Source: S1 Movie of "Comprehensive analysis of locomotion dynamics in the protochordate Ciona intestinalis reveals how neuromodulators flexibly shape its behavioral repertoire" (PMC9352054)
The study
The authors film single, freely swimming larvae, some in plain artificial seawater and others in drugs that target bioamine signalling or under light stimuli. They track the body midline from head to tail and use computational methods to look for recurring patterns of movement.

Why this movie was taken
It is an example clip of one larva, accompanying the search for repeated movements in 1-second and 5-second windows. The larva (about 1.3 mm long, rigid head and flexible tail) swims in a circular agarose arena, 10 mm wide and 3 mm deep, so it can also move in depth. There is no fluorescent marker; lighting is infrared, and in these frames the larva is dark on a pale background. Recordings were made at 30 frames per second at 14°C; the clip has 150 frames, about 5 s if none were dropped. No clock or scale bar is visible in the supplied frames. Whether this larva was drug-treated or light-stimulated is not stated.

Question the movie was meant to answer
How do the larva's body posture, speed and path change over the clip?

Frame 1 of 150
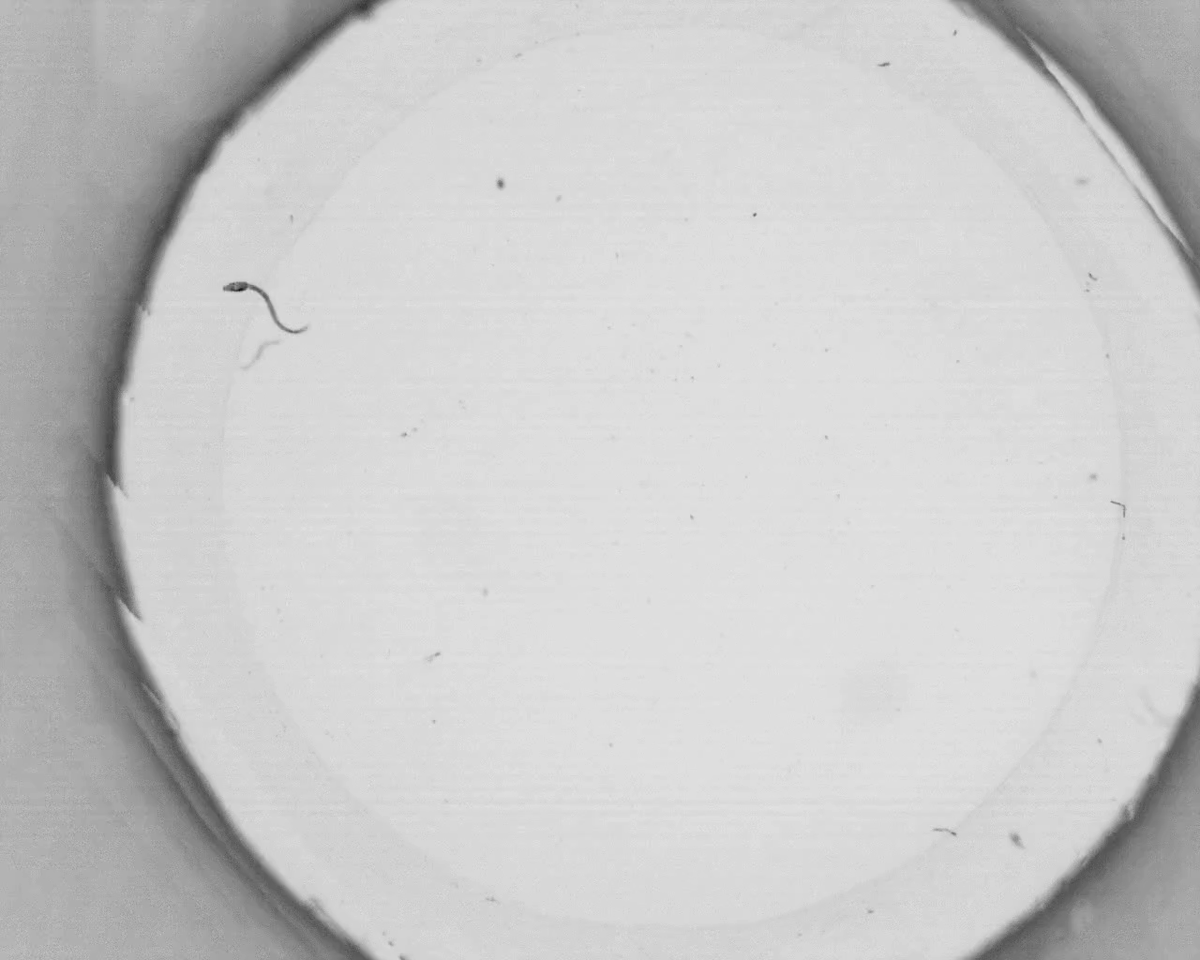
A Ciona larva swims by bending its tail with two bands of muscle, about 18 cells on each side, against a stiff notochord of 40 cells that resists shortening. From earlier anatomical and physiological work, motor neurons of the motor ganglion, at the base of the tail, excite the muscle largely with acetylcholine, while inhibitory neurons help the two sides alternate. The rigid head houses the brain vesicle, with its light and gravity sensors, and carries adhesive papillae at its tip for settlement. Bioamines such as dopamine could tune this small circuit, and the study asks whether its output resolves into recurring postures and manoeuvres.

Here the larva holds its tail in two opposing curves, one behind the head and the other nearer the tip, as expected of a bending wave in active swimming. The S-shape need not mean that nerves drive each tail level separately. Gap junctions join the muscle cells of each side, and activity has been reported either to spread tailward from the innervated front cells (PMC5140270) or to rise almost together along one side, leaving muscle, notochord and water drag to shape the wave (PMC2822779). A single frame cannot show whether the wave is travelling, and a held posture is still possible. The head points toward the arena wall, less than a body length away, so continuing forward would soon require a turn or bring contact. Speed, and any response to drug or light, cannot be judged yet.

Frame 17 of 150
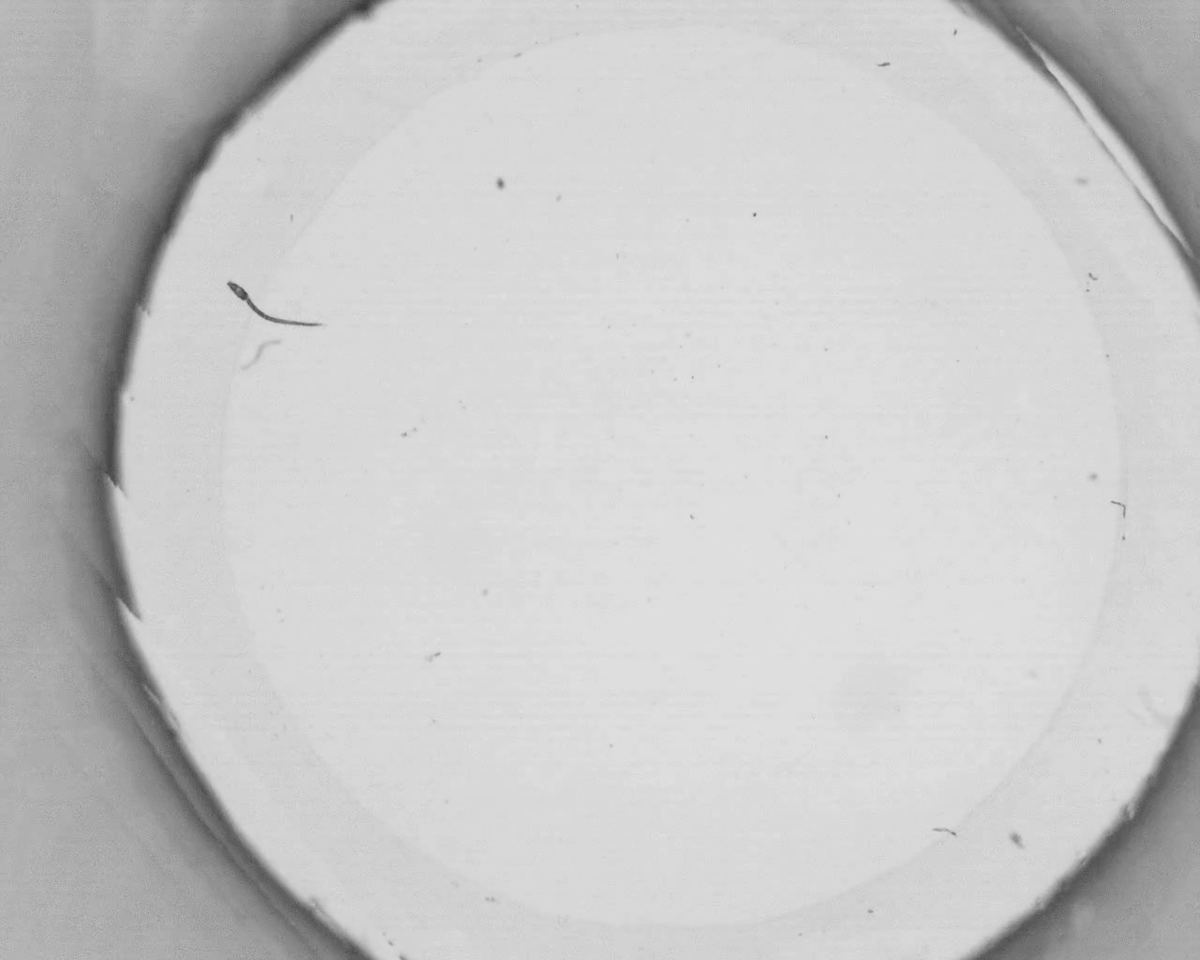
The larva has stopped swimming and rests nearly motionless in a shallow one-sided bend. The S-shape was gone within about 0.1 s, so it was a brief posture, not a held one, and probably the last stroke of a bout. As the tail unbent, the head swung some tens of degrees toward what became the concave side, yet the body made almost no forward progress and did not reach the wall.

The bend deepened slightly over the next 0.1–0.2 s, then barely changed for about a quarter of a second. With no net travel either, a beat hidden between frames is unlikely. Alternating motor drive has probably paused, letting the notochord and tail sheath spring the tail back. The remaining curve could be weak sustained contraction on the concave side or simply the tail's resting shape; without muscle or calcium recording, the movie cannot separate them. Nor does it show what ended the bout.

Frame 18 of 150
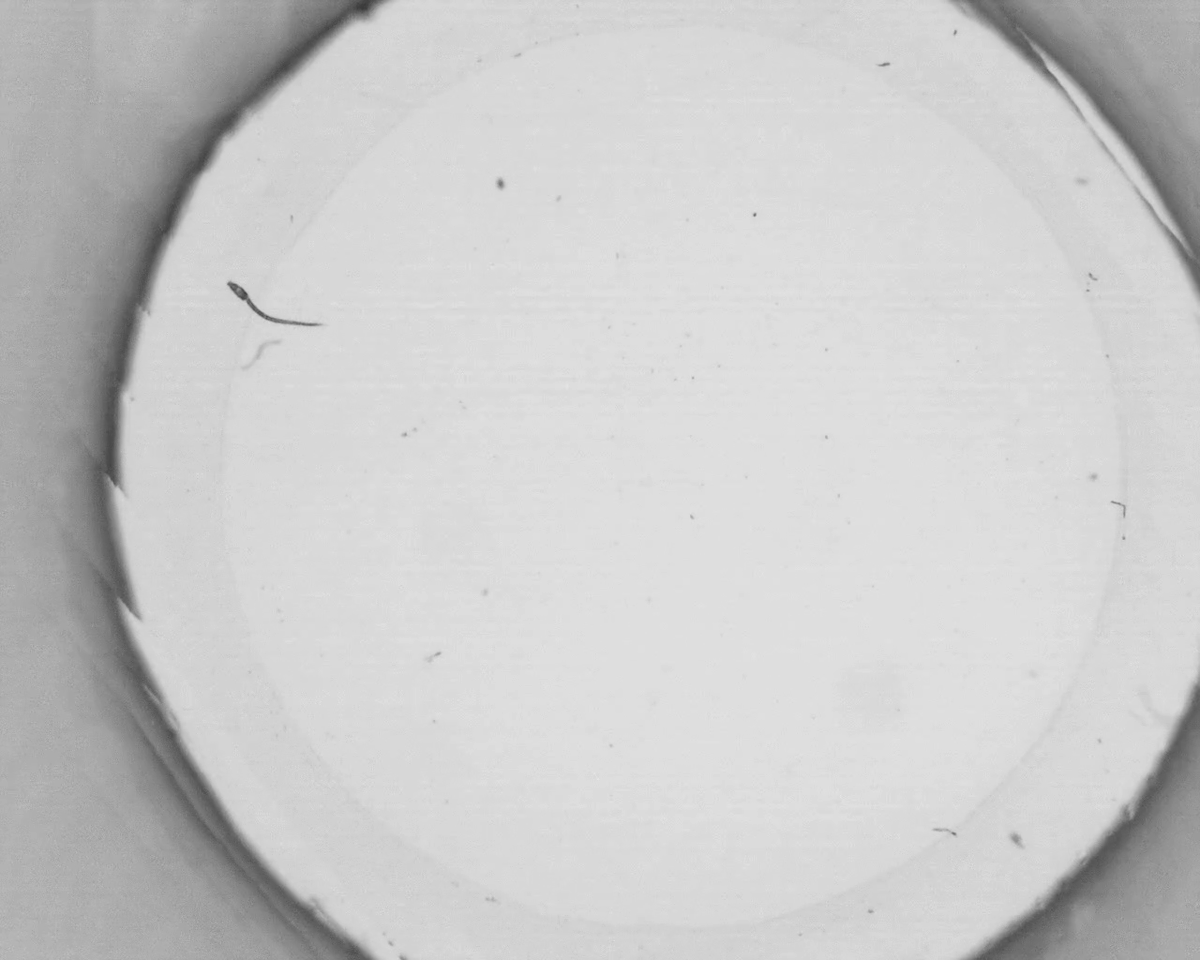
The larva is still paused: over this single interval, about 33 ms, its head position, heading and shallow one-sided tail bend do not measurably change. The swimming circuit is therefore producing no visible stroke, although weak, steady muscle tone holding the bend remains possible.

One frame adds little, because a beat in other ascidian larvae can be about as short as this interval. The stronger evidence for a real pause is still the run of matching postures before it. The lack of drift also fits an animal this small, since water drag quickly stops any glide once the tail stops pushing. Nothing yet shows when the next bout will start or which side will contract first.

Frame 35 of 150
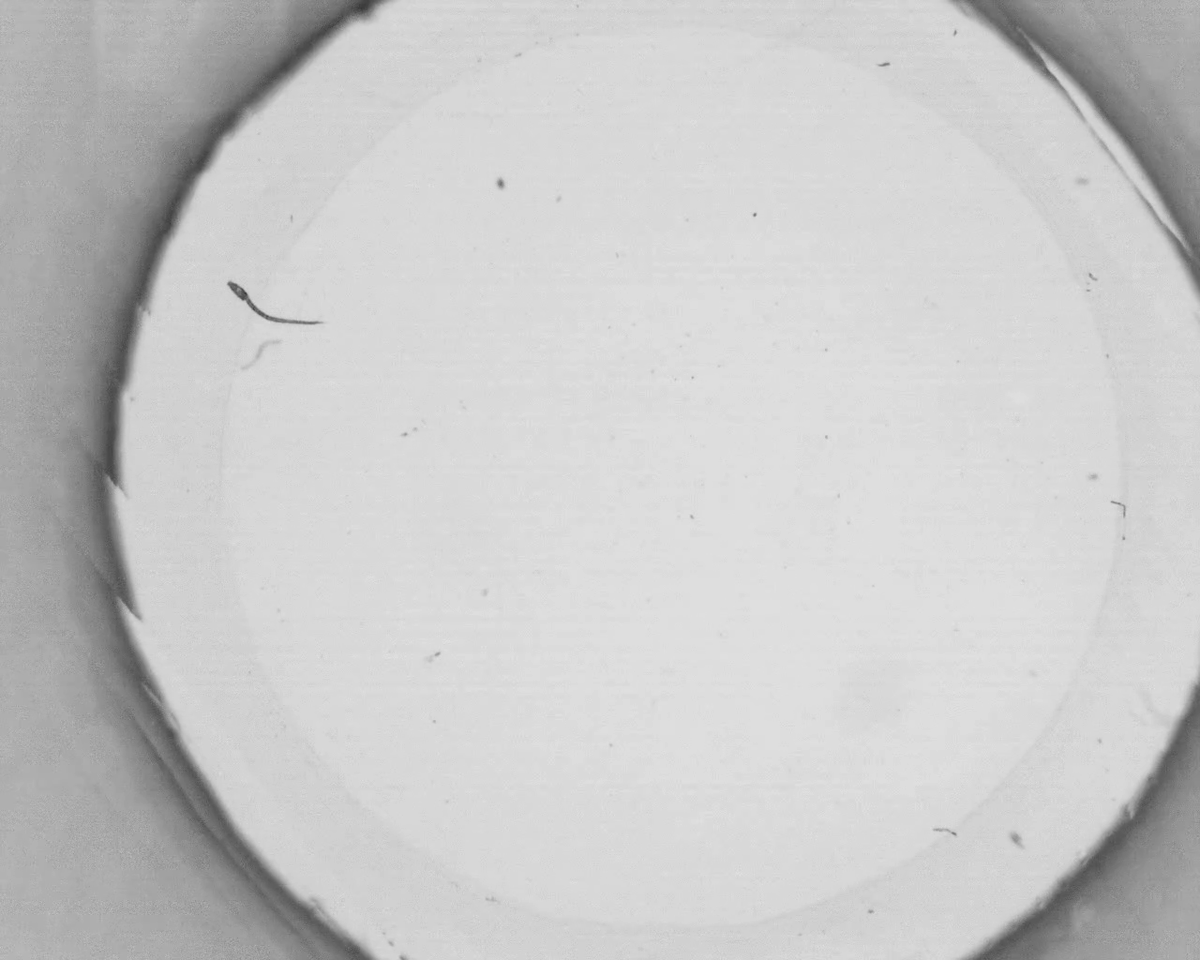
The swimming circuit stays silent for another 0.57 s or so, stretching the pause to nearly a second. The head keeps its place and heading short of the wall, and no bending wave crosses the tail in any frame, 33 ms apart. A stroke of the kind that opened the clip would have shifted or turned the body, so a hidden one is unlikely.

The rear of the tail does creep very slightly toward the concave side, by only a few hundredths of a millimetre. That is far too slow for a swimming stroke. A slow change in muscle tone, relaxation of the notochord and tail sheath, or passive tilting in the water could each produce it, and it is close to the limit of what these frames resolve.

Because the curve outlasts the stroke by so long, lingering recoil from the last beat is less likely. A resting set of the tail or weak one-sided tone fits better. The cause of the pause, including any drug or light effect, remains unknown.

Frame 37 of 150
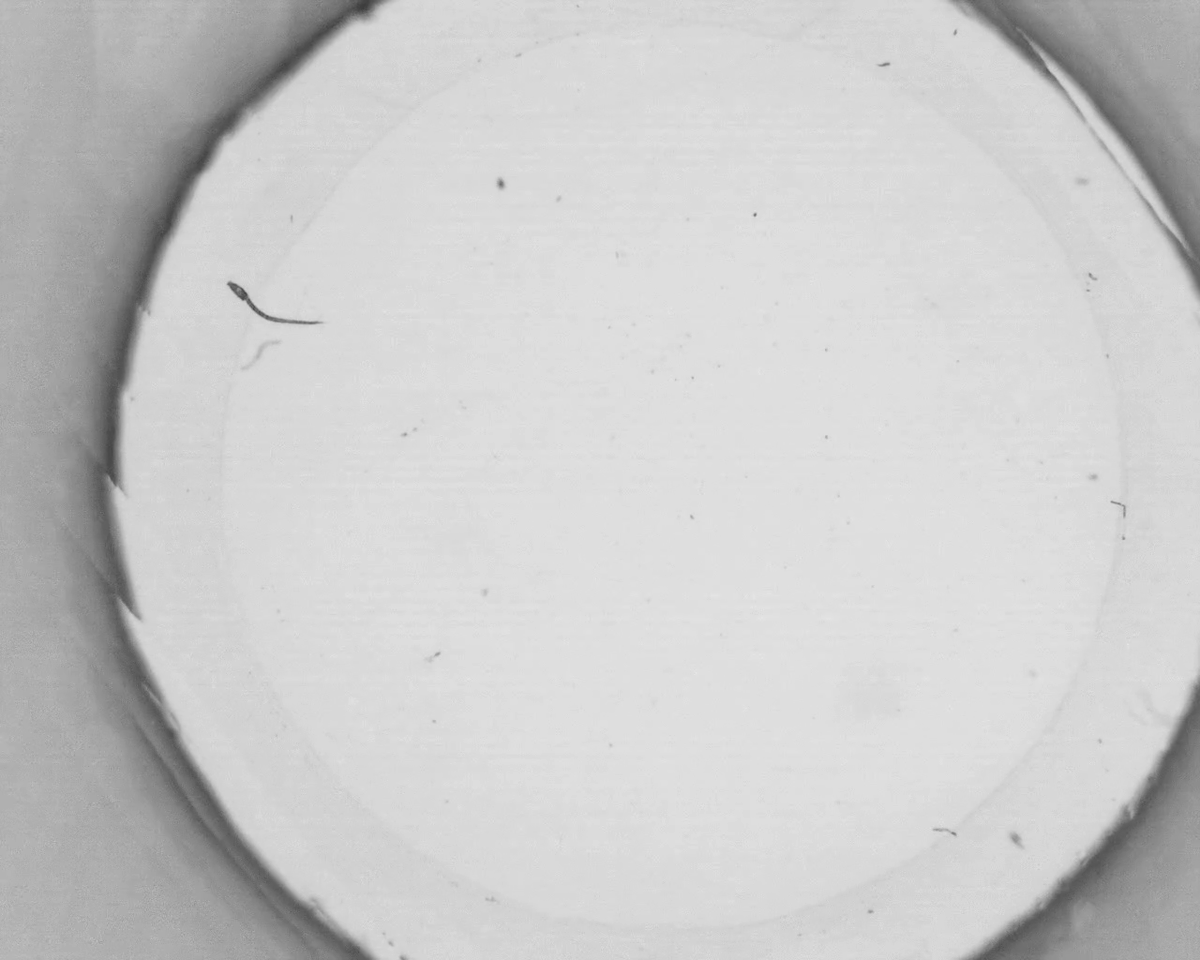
The larva stays paused for another 67 ms or so, with its head position, heading and shallow tail bend unchanged across three consecutive frames. The motor circuit is therefore still producing no visible stroke, and the pause now lasts about 1.1 s since the opening S-shape disappeared.

These frames follow one another without gaps, so a missed beat would have had to begin and end within a single 33 ms interval and leave the body exactly where it was, which is unlikely. The slow creep of the rear tail does not measurably continue, but at that rate it would be too small to see over so short a time. The steady curve still fits either a resting set of the tail or weak one-sided muscle tone. The larva shows no preparatory bend that would signal a new bout.

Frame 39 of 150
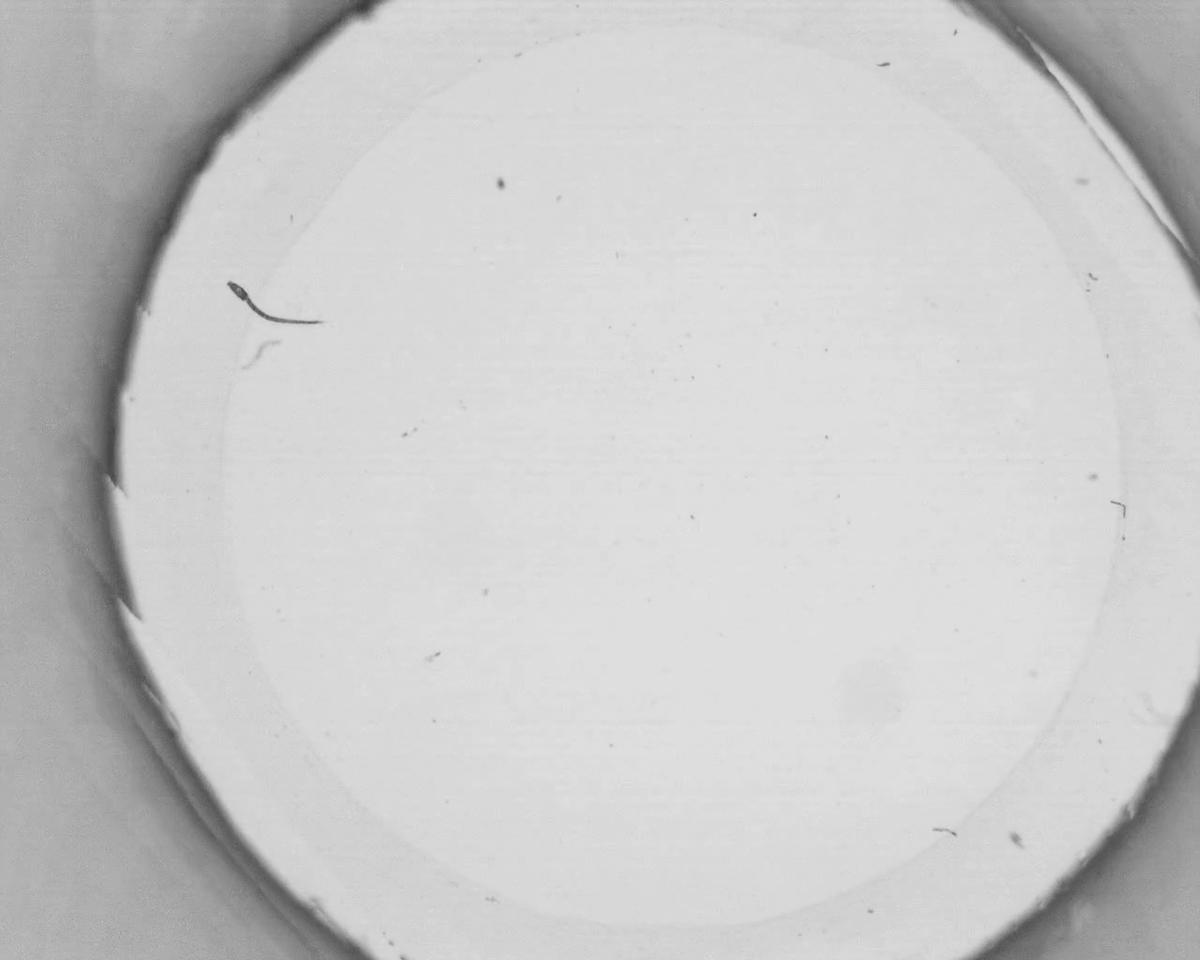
The larva remains paused for another 67 ms or so: its head position, heading and shallow tail bend do not measurably change over three consecutive frames. The motor circuit still drives no visible stroke, about 1.2 s after the opening S-shape vanished.

The tail neither straightens further nor bends more, so this interval cannot separate a resting set of the tail from weak one-sided muscle tone. The pause has now lasted longer than the study's shorter, 1-second window, so this quiet, curved posture could fill such a window by itself. Stillness is therefore a sustained part of this larva's behaviour in the clip, and not only a gap between strokes, though one pause cannot show whether it recurs.

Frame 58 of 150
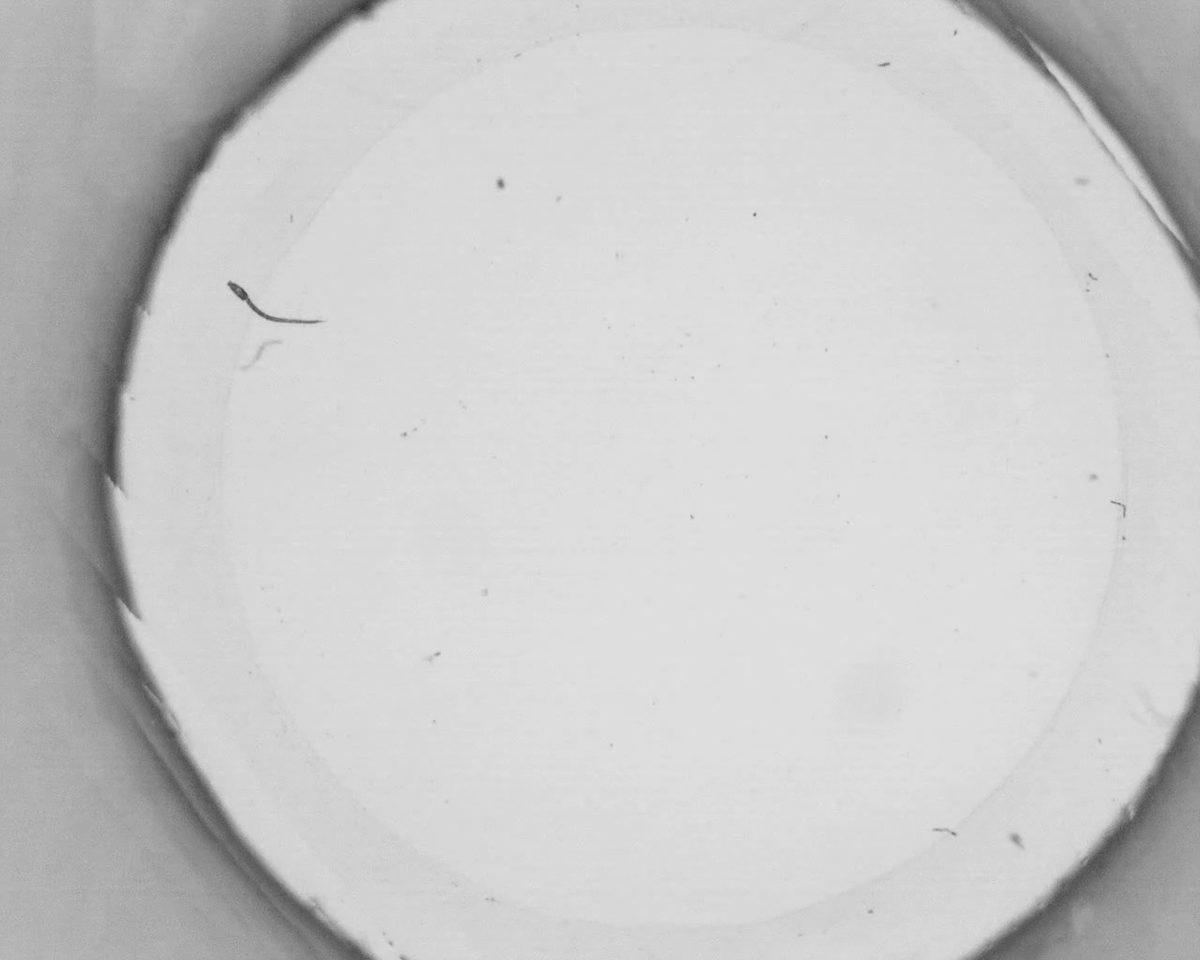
The larva's pause continues for another 0.63 s or so, bringing it to about 1.8 s since the opening S-shape disappeared. The motor circuit produces no visible stroke: the head keeps its place and heading short of the wall, and the same shallow one-sided bend holds in every frame. Samples 33 ms apart, with heading and position both unchanged, leave little room for a hidden beat.

The rear tail shifts by no more than about a hundredth of a millimetre, so its earlier creep has not measurably continued. Over a similar time, this argues against steady tilting or a progressive rise in muscle tone, while a resting tail set or constant weak tone still fits.

The body also stays equally sharp, giving no sign of a large change in depth. The larva may be nearly neutrally buoyant or resting on the arena floor, where contact would help prevent drift; this view from one direction cannot tell.

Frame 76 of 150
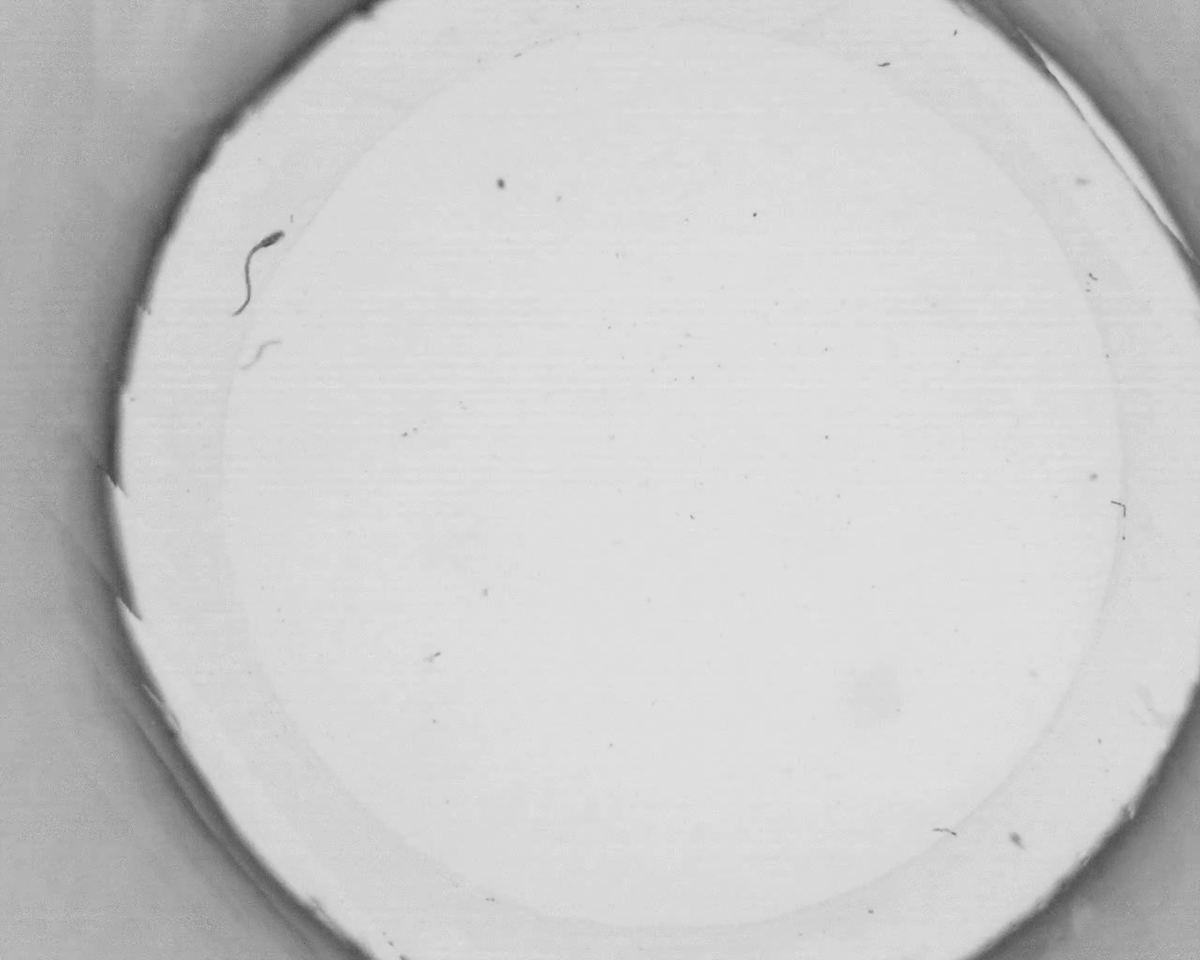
The larva's motor circuit has restarted, ending a pause of about 2 s and opening a new bout with a sharp turn. The resting posture holds until 0.33 s before this frame. In the next 33 ms the front and middle of the tail fold about 150° toward the already concave right side, and the head swings roughly 70° right. Strong contraction on that side is the likely cause. One frame later the fold has become a hook in the rear tail, as a bend travelling from head to tail would, and left and right bends then alternate at about 13 beats per second, with faster hidden beats still possible.

The body axis turns by about 60° in the first 0.1 s and 100° in all, and the head moves about 0.9 mm, much of it by rotation, so the larva no longer faces the nearby wall. A fast one-sided fold that redirects the body before rhythmic swimming resembles a startle response. No wall contact or stimulus is visible, so an internal or light trigger remains possible. The fold matches the side of the resting curve, which could reflect biased tone or simply tail shape.

